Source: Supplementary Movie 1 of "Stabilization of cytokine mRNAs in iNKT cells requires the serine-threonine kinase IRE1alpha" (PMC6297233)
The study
The authors study IRE1α, a sensor of endoplasmic reticulum stress, in invariant natural killer T (iNKT) cells of mice. They delete it in T cells with CD4-cre and compare the development, behaviour and function of iNKT cells with controls.

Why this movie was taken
It is the steady-state part of an intravital multiphoton comparison of the liver in living mice, recorded before any injection of the iNKT ligand α-GalCer. Left panel: control mouse (CXCR6 gfp/−, IRE1α F/F). Right panel: IRE1α-deficient mouse (CXCR6 gfp/−, CD4-cre, IRE1α Δ/Δ). Green is GFP from the CXCR6 locus, used as a reporter for liver iNKT cells. Blue strands are collagen fibres at the liver periphery (second harmonic signal); bright blue spots are autofluorescent retinoid-containing lipid droplets in hepatic stellate cells. The red-orange signal is not explained. Each panel is a 3D box with a grid and ticks. Steady-state imaging lasted 2 h; the frame interval and scale are not given, and no clock is printed.

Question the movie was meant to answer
How do green cells behave over time in the unstimulated liver, and does this differ between the two genotypes?

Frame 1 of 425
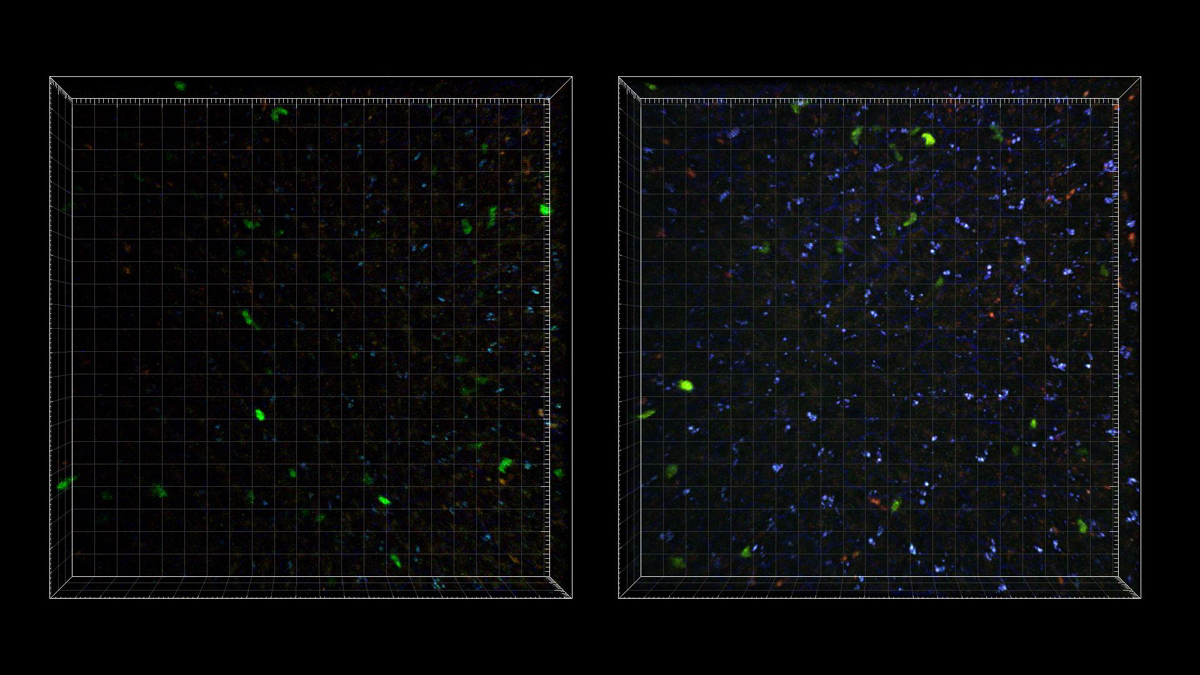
Liver iNKT cells live mainly inside the sinusoids, the narrow blood channels between hepatocyte plates. In earlier intravital work they crawl along the endothelium without directional bias and independently of flow [PMC4438604], presumably surveying for CD1d-presented lipid. CXCR6 and its endothelial ligand CXCL16 sustain their survival but were not needed for the crawling itself [PMC7527534]. Here GFP from the CXCR6 locus marks them; about three quarters of the bright GFP cells in such livers are iNKT cells, so some may be other lymphocytes. Stellate cells, seen by their autofluorescent retinoid droplets, wrap the sinusoids from outside and so roughly mark the unlabelled vascular network, and fine collagen strands, clearest in the mutant field, place it near the liver surface. IRE1α senses unfolded protein in the ER and splices Xbp1 mRNA, and CD4-cre removes it from developing T cells in the thymus. The comparison asks whether patrolling at rest needs this pathway.

Before α-GalCer, both livers hold about twenty scattered single GFP-positive cells without obvious clusters, as expected of a dispersed surveillance population. Several are elongated or bent, including control cells, which suggests polarised crawling within narrow channels; one frame cannot show movement. Dimmer cells may simply lie deeper. The stellate droplets are far more conspicuous in the IRE1α-deficient liver, but depth or display settings could explain that, so I would not read it as a genotype effect.

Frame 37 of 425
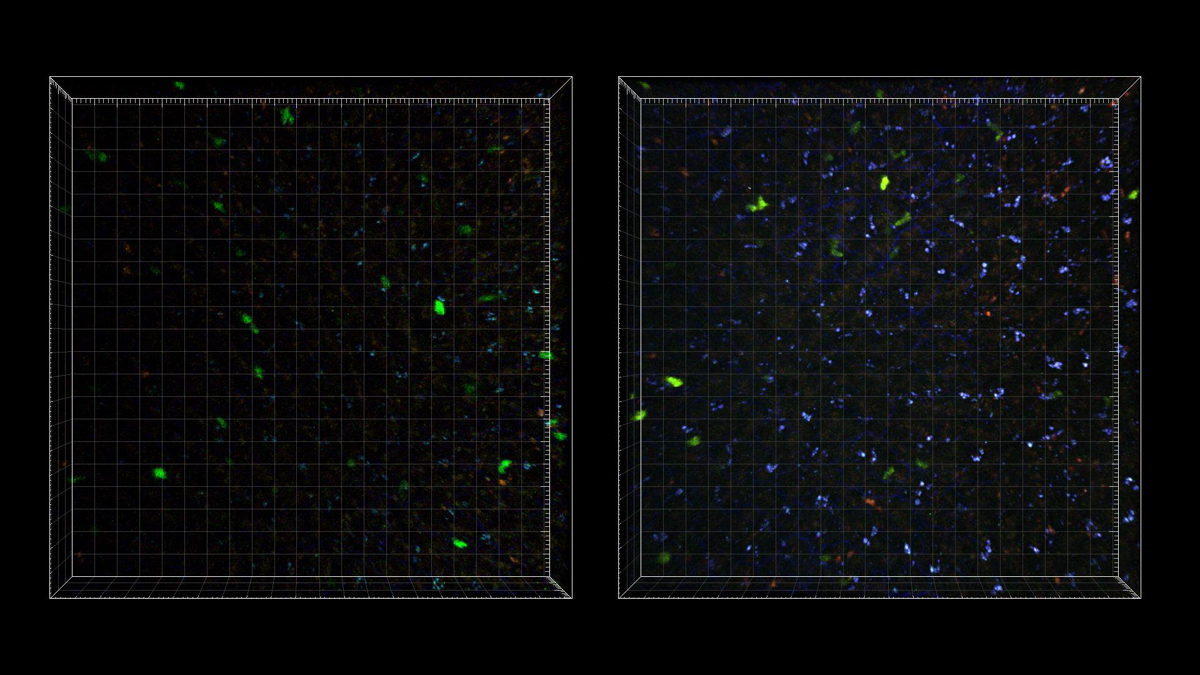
The GFP-positive cells patrol individually in both livers, and they are truly migrating, because the stellate-cell droplets around them barely shift. In the control, one bright cell near the lower edge advances steadily for six to seven cell lengths along a gently curving path. Another keeps changing shape but stays put near the right edge, so crawling cells coexist with arrested ones.

IRE1α-deficient cells do the same: a bright upper cell travels about five cell lengths, alternating between stretched and compact, while one near the left edge extends a protrusion yet only shuffles back and forth. Probably actin-driven polarisation against the sinusoid wall powers this stop-and-go search; which adhesion molecules grip is unclear, since antibodies to the integrin LFA-1 and its ligand ICAM-1 left sinusoidal crawling intact in earlier work [PMC4438604]. Passive transport in blood would be much faster and one-way.

Cells that appear, brighten or fade are probably changing depth, since GFP cannot turn over that quickly. Losing IRE1α clearly does not abolish basal crawling, but these few tracks cannot exclude a modest speed difference.

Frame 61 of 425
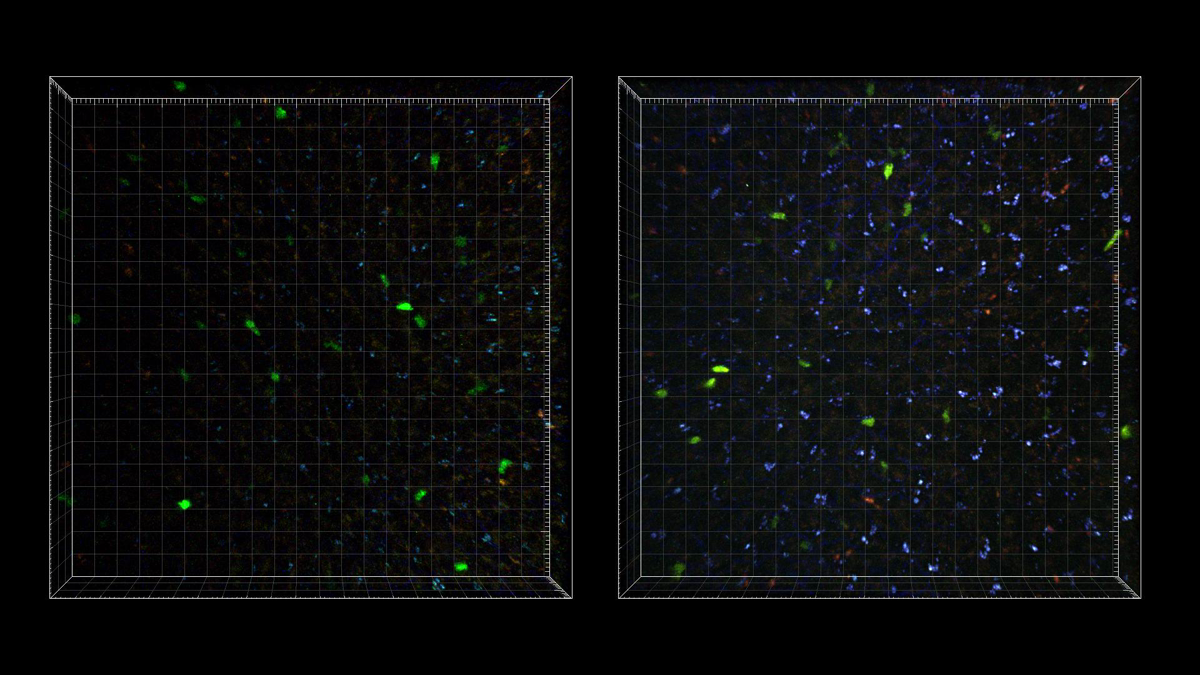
In both livers the iNKT cells keep patrolling singly, in alternating runs and pauses, and neighbours sometimes take the same route. In the control, a bright cell pauses, bends, then turns away, and a dimmer stretched cell emerges beside it and follows in the same direction. In the IRE1α-deficient liver, a cell near the left edge catches up with a brighter one ahead of it while a third, dimmer cell trails behind. Such files would be expected if sinusoids confine the cells, although shared guidance cues or overlap in depth could also explain them.

Pausing is equally common. The bent control cell remains in place while remodelling its outline, probably held by adhesion, and a bright upper mutant cell now only shuffles locally. Another mutant cell lower in the tissue lingers, then sets off late in the interval, so arrest is reversible. No stable clusters form in either liver, and loss of IRE1α still shows no obvious effect on basal patrolling.

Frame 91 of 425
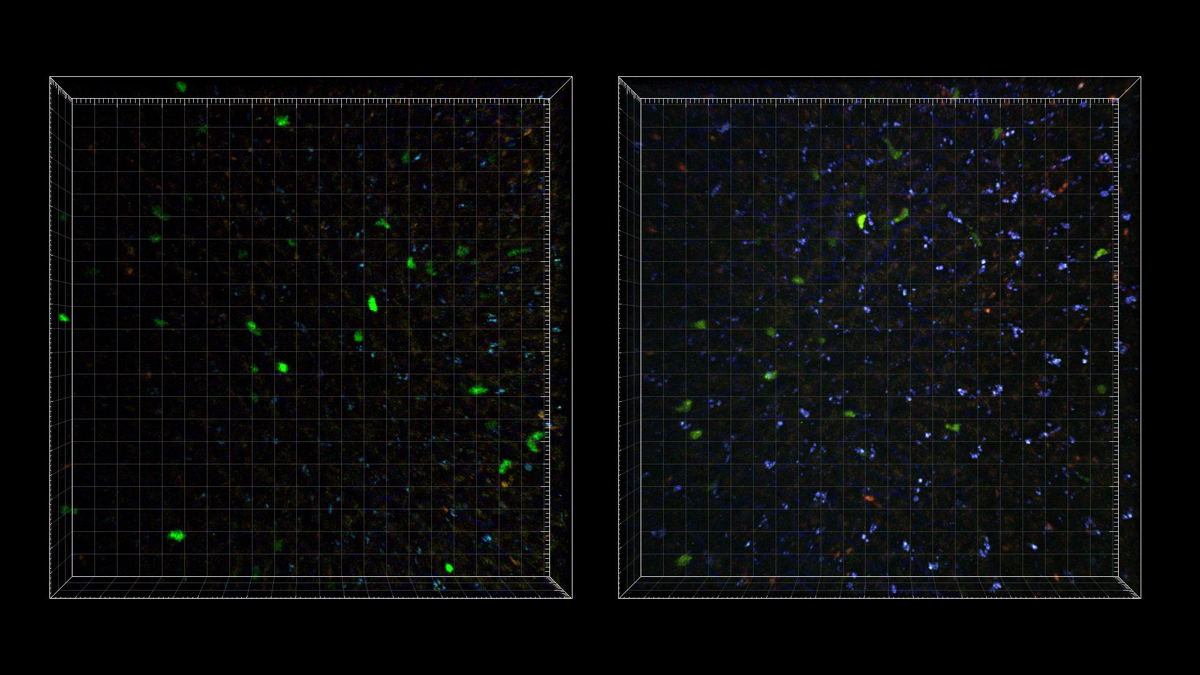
INKT cells in both livers go on searching singly, and this interval shows how they turn. In the control, the bright central cell becomes branched, stretches along a new heading, rounds up, then doubles back. The bright lower cell forks before veering off the other way. Probably rival actin protrusions compete until one wins and resets the cell's polarity, perhaps at sinusoid junctions, which are unlabelled here. A third control cell also reverses while a neighbour stays put, so tissue drift or simple carriage by blood cannot explain these turns.

In the IRE1α-deficient liver, the bright upper cell that had been shuffling resumes a sustained run of four to five cell lengths. The two close cells near the left edge separate in opposite directions, so their file was only a brief encounter, not lasting following or a stable contact. The brighter one then dims, probably by moving deeper. Pausing, restarting and redirecting therefore all persist without IRE1α.

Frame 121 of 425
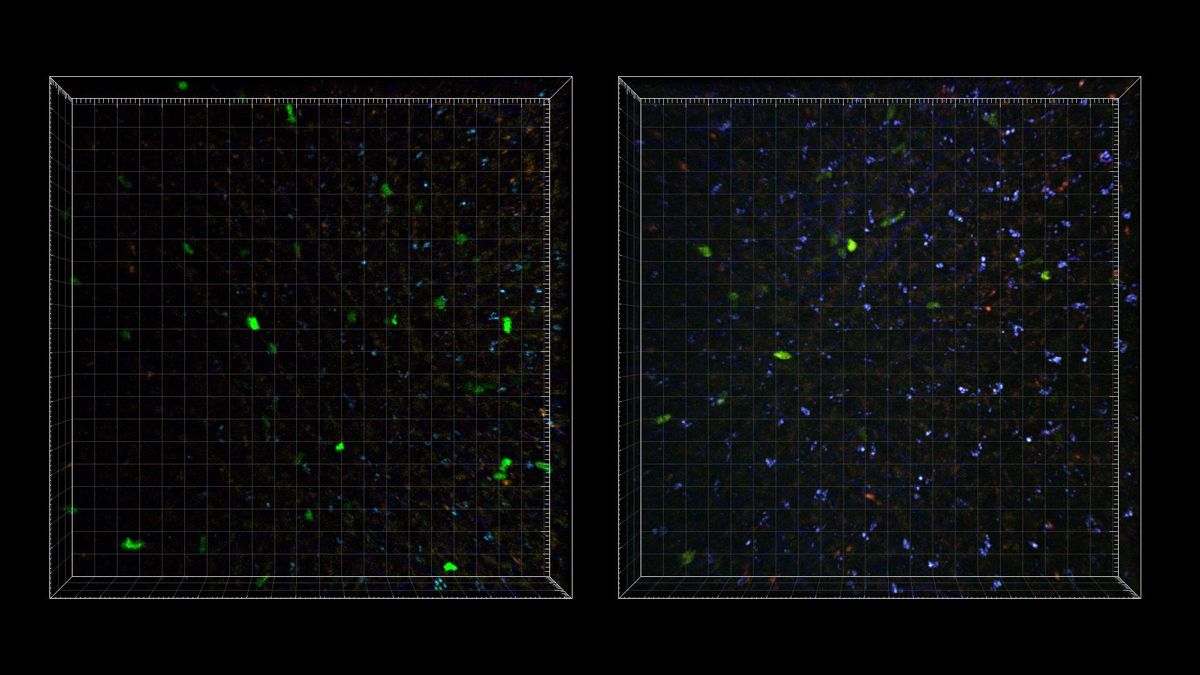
The iNKT cells keep searching in both livers, and the long-arrested control cell shows that a crawling neighbour can come to it. Near the right edge, two cells crawl in from the border; one of them reaches the bent cell and draws up against it, giving a two-lobed outline, while the bent cell holds its place. The bright central pair shows the same: a mobile cell slides past a dimmer one along a single line and ends over the stay-put cell behind it, by contact or overlap in depth. Elsewhere a bright cell crawls in from the right edge, then slows and turns, a lower-left cell lingers before setting off, and the bright central cell reverses again and dims, probably by going deeper. Cells beside one another can thus be in opposite states, as if each switches on its own rather than on a tissue-wide cue.

IRE1α-deficient cells cover comparable ground: a dim central cell brightens and runs about seven cell lengths, a left-hand cell follows a curved path, and a right-hand cell stretches and moves inward. The bright upper cell has slowed to a creep, and one at lower left stays put.

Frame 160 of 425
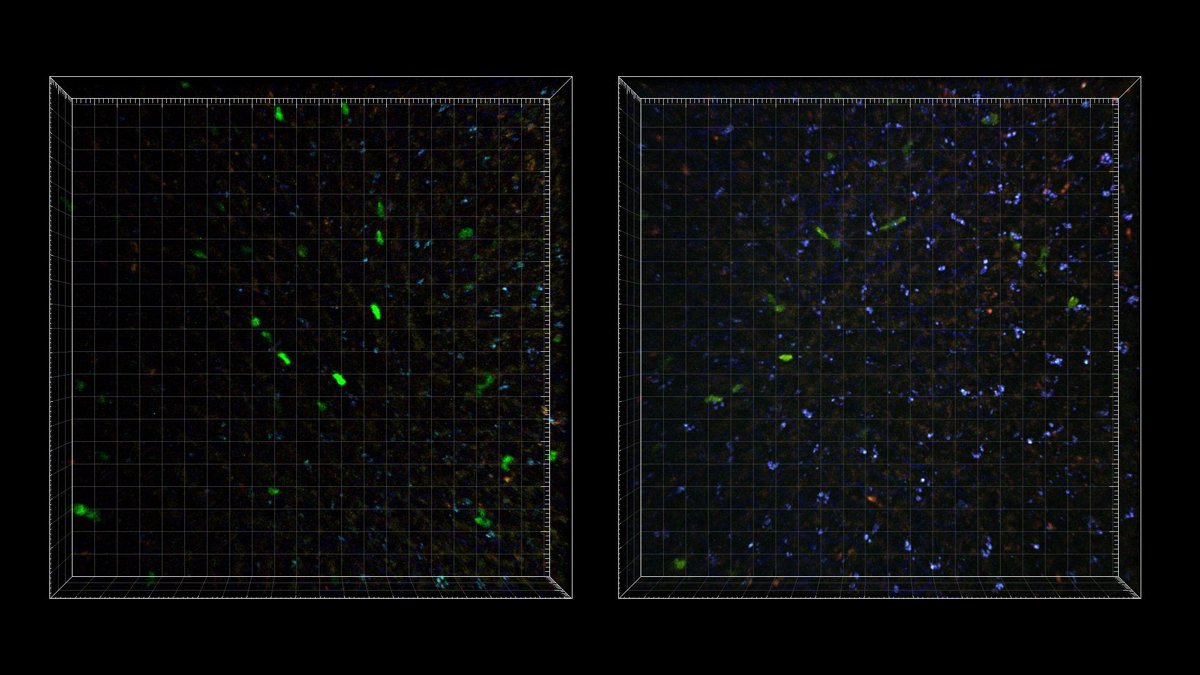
The iNKT cells keep patrolling in both livers, and this interval adds evidence for shared paths and backtracking. In the control, two cells that started several cell lengths apart converge onto one track and crawl along it in file, while a third heads the same way, then turns back, brightens and slows. To their left, the cell that had reached the stay-put one leaves again along the line it came by, stretching as it goes, so this is a visit ending, not a division. Near the right edge the other visitor likewise slips past the bent cell and crawls off, and the bent cell still holds its place. Neither contact arrested the visitor for long. Sinusoidal confinement would explain the common tracks, though the vessels are unlabelled.

In the IRE1α-deficient liver, the bright central cell runs several body lengths, then returns almost to its start, so net displacement greatly understates its search. A right-hand cell also doubles back, another curves inward from the upper left, and the bright upper cell creeps, then stretches and dims. The behavioural repertoire still looks shared between genotypes.

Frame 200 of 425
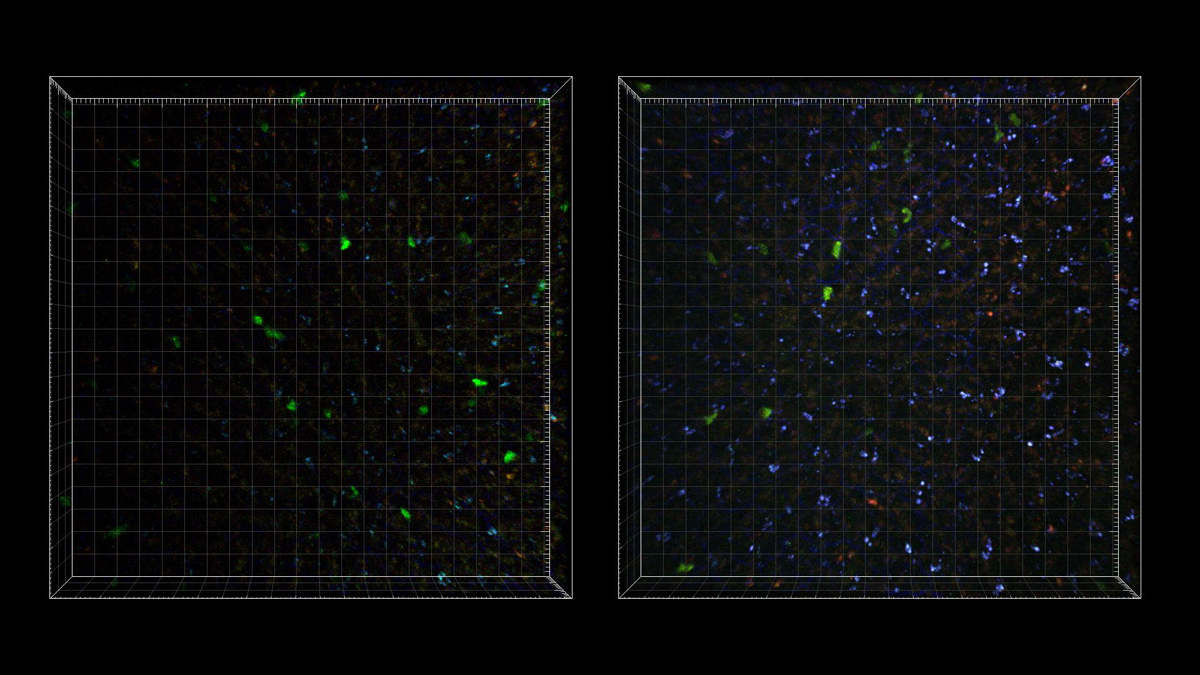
The iNKT cells go on searching independently in both livers, and now two-way traffic argues against flow or one shared gradient setting their direction. In the control, two bright central cells pass close by in opposite directions: one slides away from the stay-put cell to their left, while the other dims and draws up beside that cell. A third runs on for five to six cell lengths, with a pause midway, stretching and then rounding as it goes. Near the right edge a faint patch gives way to a bright, elongated cell, probably rising from depth. The bent cell is still in place, so some arrests are long.

In the IRE1α-deficient liver, the central cell dims and pauses, then brightens and runs, while an upper cell advances toward it. They end about three cell lengths apart, so no contact has been made. Two left-hand cells overlap, then part, and a right-hand cell vanishes near the edge. Neither genotype forms a cluster, and basal patrolling still looks alike.

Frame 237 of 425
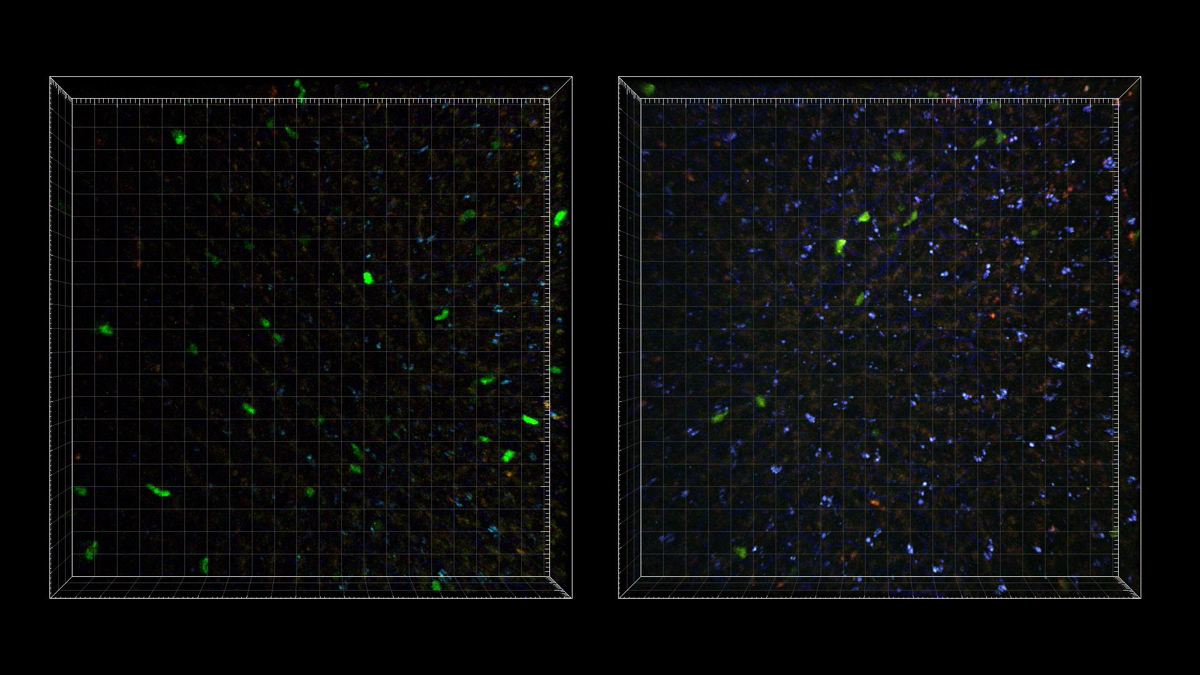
The iNKT cells keep patrolling, and close encounters now end in different ways. In the IRE1α-deficient liver, the two bright upper cells draw up against each other and sit side by side, then one moves away while the other lingers. Their identities blur while they touch, and separation in depth could mimic contact. Beside them a thin cell that has held the same spot since the first frame again stretches toward them, then shortens back to its fixed end, as expected of a cell probing a narrow channel without committing its rear. No lasting cluster results. Elsewhere a lower-left mutant cell crawls inward while two left-hand cells barely move.

In the control, by contrast, the central pair stays close together throughout; its brighter member has also kept its place from the start. Shared adhesion sites, local cues or chance could each explain this. Around it, about ten control cells run more than three cell lengths along different headings, against about three in the mutant, and the bright upper control cell pauses, then reverses. The long-arrested bent cell still holds its place.

Both run and arrest thus persist without IRE1α; the lower tally of mutant runs here rests on too few cells to call a difference.

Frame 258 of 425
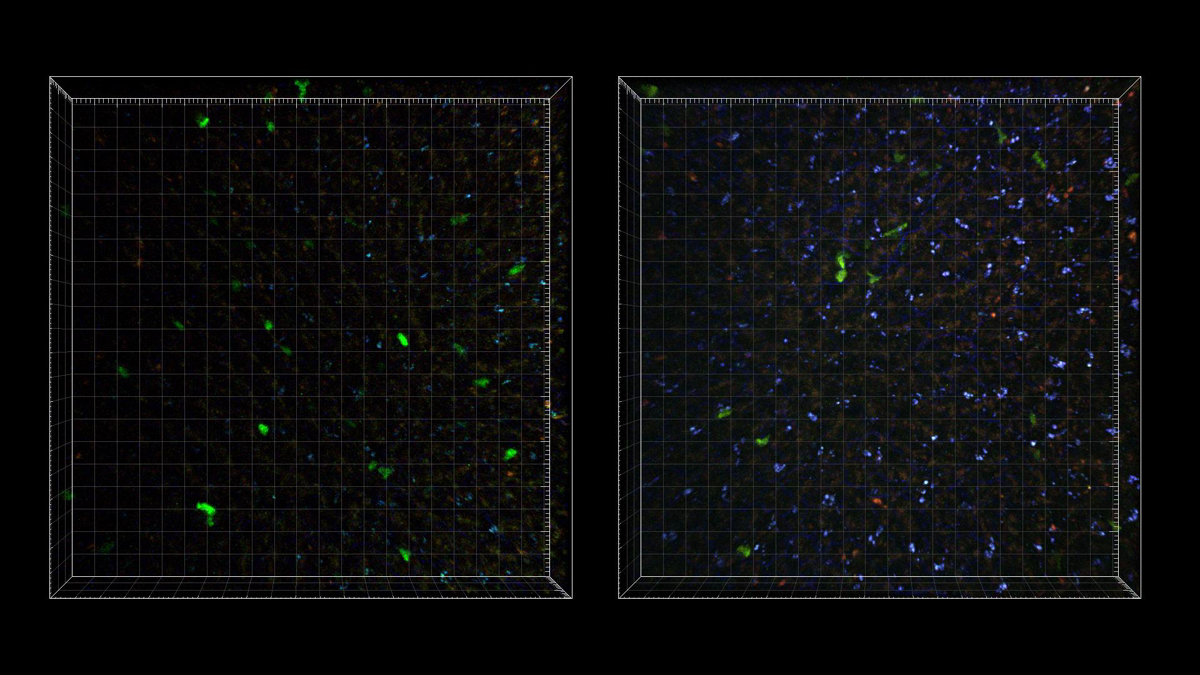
The iNKT cells keep patrolling, but meetings are becoming more sustained. In the IRE1α-deficient liver, the two bright upper cells that had parted converge again and stay against each other, their shared axis turning as if one slides around the other. The thin neighbour lengthens toward them from its fixed end and a branched cell edges closer, making a loose group of four. This qualifies my earlier view that the encounter left no lasting association. A local chemokine or adhesive site, or a shared sinusoid, could hold them there; antigen-driven arrest is possible but untested, and chance is not excluded.

The control shows a comparable encounter: the bright lower-left cell forks and turns, then meets a dimmer cell coming the other way, and their outlines join, by contact or overlap in depth. Meanwhile, the bright central cell makes a sustained run of about five cell lengths, two bright cells are lost at the right edge as another brightens just inside it, and the bent cell stays arrested. One small group is too little to call a genotype difference.

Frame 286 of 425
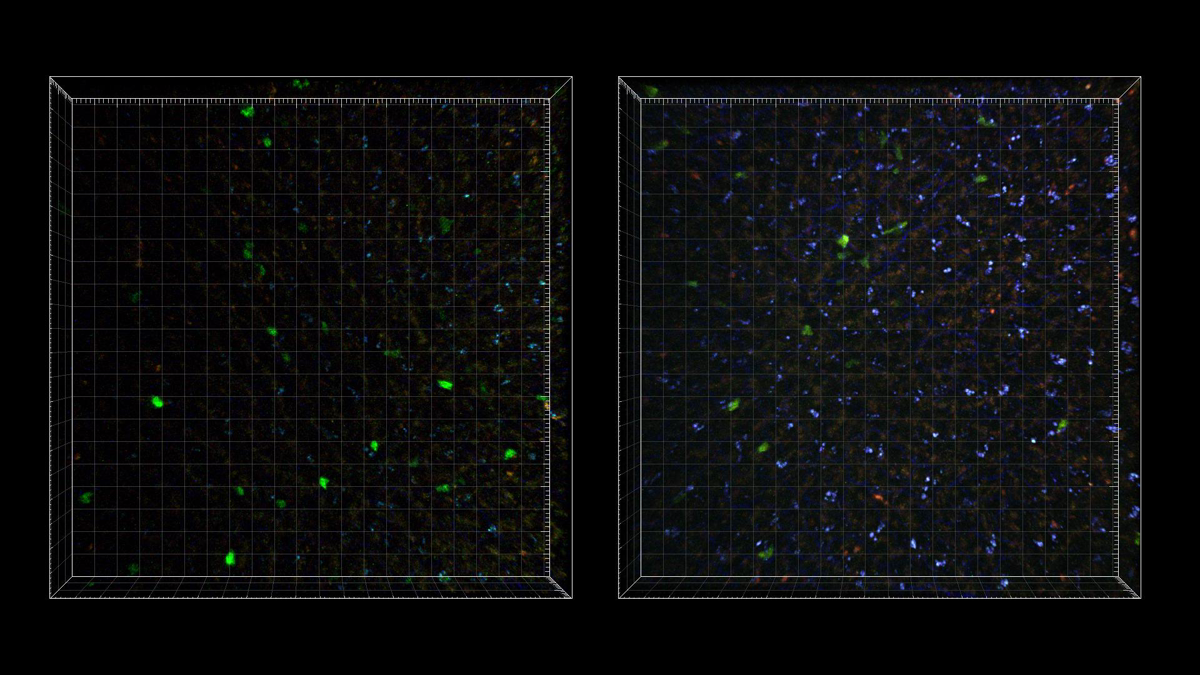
The encounters in both livers come apart as the iNKT cells resume crawling, so they look like pauses in patrolling rather than a start of stable clustering. In the IRE1α-deficient liver, one of the two bright upper cells elongates, pulls free and runs several cell lengths before dimming, while its partner only creeps the opposite way. The thin neighbour contracts to its fixed end, becomes compact, then lengthens again without changing place. This loosening weakens the case for antigen-driven arrest, though brief contacts could still carry signals.

In the control, the joined lower-left cells form a two-lobed outline and then separate: the bright one turns sharply and crawls away, while the dimmer one lingers and fades. A second close pair also splits, one partner staying and brightening as the other leaves. Two other control cells make sustained runs on similar headings, and the bent cell remains arrested. Release after contact, probably by adhesion turnover and repolarisation, therefore does not visibly require IRE1α.

